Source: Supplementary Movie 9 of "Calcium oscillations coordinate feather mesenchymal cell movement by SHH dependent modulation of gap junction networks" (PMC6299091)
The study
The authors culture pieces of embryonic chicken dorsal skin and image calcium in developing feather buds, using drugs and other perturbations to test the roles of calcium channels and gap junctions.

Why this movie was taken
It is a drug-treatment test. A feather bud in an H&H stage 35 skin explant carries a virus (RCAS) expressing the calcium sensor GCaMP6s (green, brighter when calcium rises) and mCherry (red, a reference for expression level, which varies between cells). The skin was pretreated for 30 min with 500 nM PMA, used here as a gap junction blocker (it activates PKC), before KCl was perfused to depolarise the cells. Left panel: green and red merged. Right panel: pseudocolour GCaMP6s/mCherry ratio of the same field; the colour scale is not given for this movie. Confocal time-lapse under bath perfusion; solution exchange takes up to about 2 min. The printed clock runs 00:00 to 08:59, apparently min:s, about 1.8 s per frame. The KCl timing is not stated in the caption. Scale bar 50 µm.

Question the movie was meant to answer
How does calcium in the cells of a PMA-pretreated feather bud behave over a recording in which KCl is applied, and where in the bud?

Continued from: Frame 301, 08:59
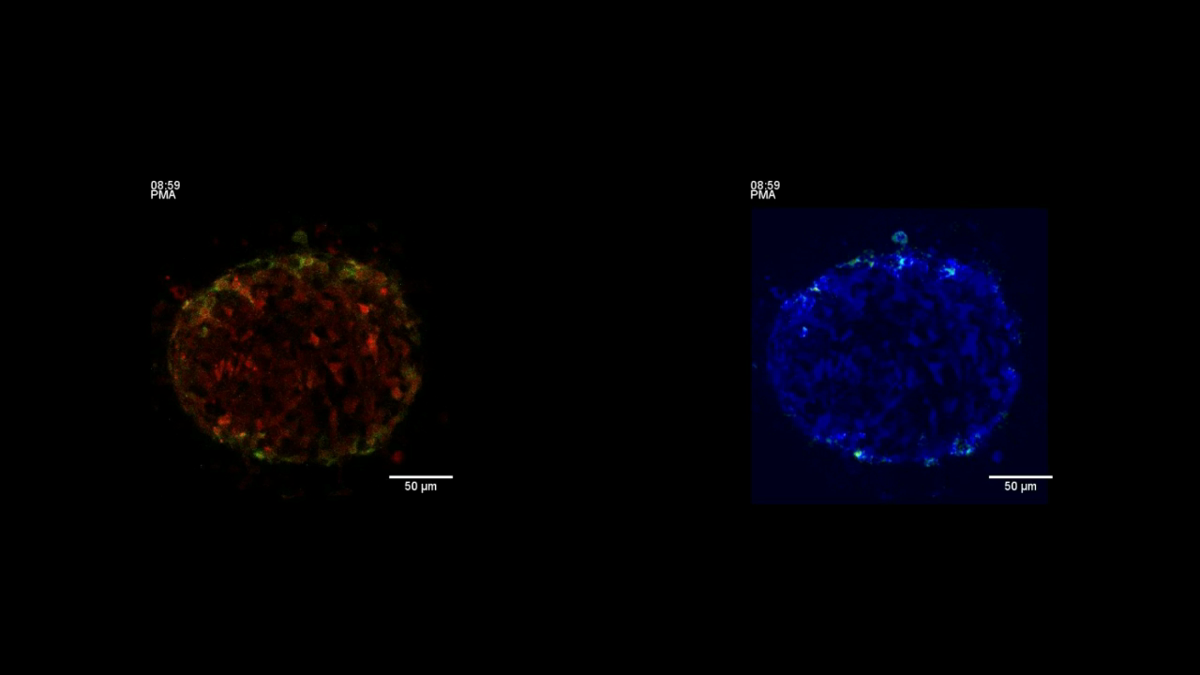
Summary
Bud cells can raise calcium through membrane channels and share signals through gap junctions. KCl depolarises them, while PMA activates PKC, which can reduce Cx43 coupling [PMC9877470]; Cx43 is the most abundant connexin in developing feathers [PMC11161087]. Under PMA alone, the core's mesenchyme-like cells rested at a low GCaMP6s/mCherry ratio, while edge cells had a patchy high ratio that was already falling.

KCl was on from 03:00 to about 06:02. The core left baseline at about 03:35 to 03:40, rose smoothly almost everywhere with mCherry unchanged, doubled by 04:32 and peaked at about 2.5 times baseline at 05:11. Cells left of centre rose most, up to about sevenfold, and were among the few that showed clearly in the ratio display. The core average declined from 05:15, before washout, while the strongest cell held its level until just after the switch. The core was back at baseline by about 07:45 and that cell by about 08:05. No front or synchronous flashing was seen. Upper-left and other edge sites strengthened from 07:33, partly through a changing optical section.

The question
The movie answers this largely. During KCl, calcium rises slowly, modestly and reversibly across nearly the whole core (about 95% of cell-sized areas), unequally between cells, with shallower core about 10 s ahead of the deepest. The edge is mixed: the lower right flank rises with KCl and fades on washout, whereas the left rim and upper shoulder lose their high ratio throughout.

Companion recordings give scale. An untreated H&H 35 bud (Supplementary Movie 5) rises about sixfold throughout its core, nearly simultaneously at all depths, against about threefold here over the matching inner region. A carbenoxolone-treated bud (Supplementary Movie 8) shows no clear rise. The PMA bud is thus weaker than the untreated one but not silent. These are single buds, and display settings may differ. Coupling was not measured and PMA may alter channels directly, so the movie cannot show that gap junctions were blocked or needed.

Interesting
1. Responsiveness differs among core cells: nearly all rise, but one left-of-centre cell rose about sevenfold, held its level while the average fell, and recovered last. It may have more voltage-gated channels, less inactivation or slower clearance. Dissociated mesenchymal cells also respond unequally (caption of Supplementary Movie 7). I am confident of the difference, not its cause. Test by repeating KCl with a channel blocker or store depletion, then staining the same cells for channels.

2. The core average falls for about 50 s while KCl is still flowing. Channel inactivation, faster clearance or an emptying store could explain it. The decline is clear, its cause uncertain. Test with longer KCl, a second pulse, and store depletion beforehand.

3. Upper-left edge cells, including one about 25 µm inside the flank whose GCaMP6s rises with steady mCherry, strengthen after washout. This could be rebound, prolonged PKC activity or spontaneous store release, but the shifting section keeps confidence low to moderate. Test with z-stacks, time-matched PMA without KCl, an inactive phorbol ester and a PKC inhibitor.

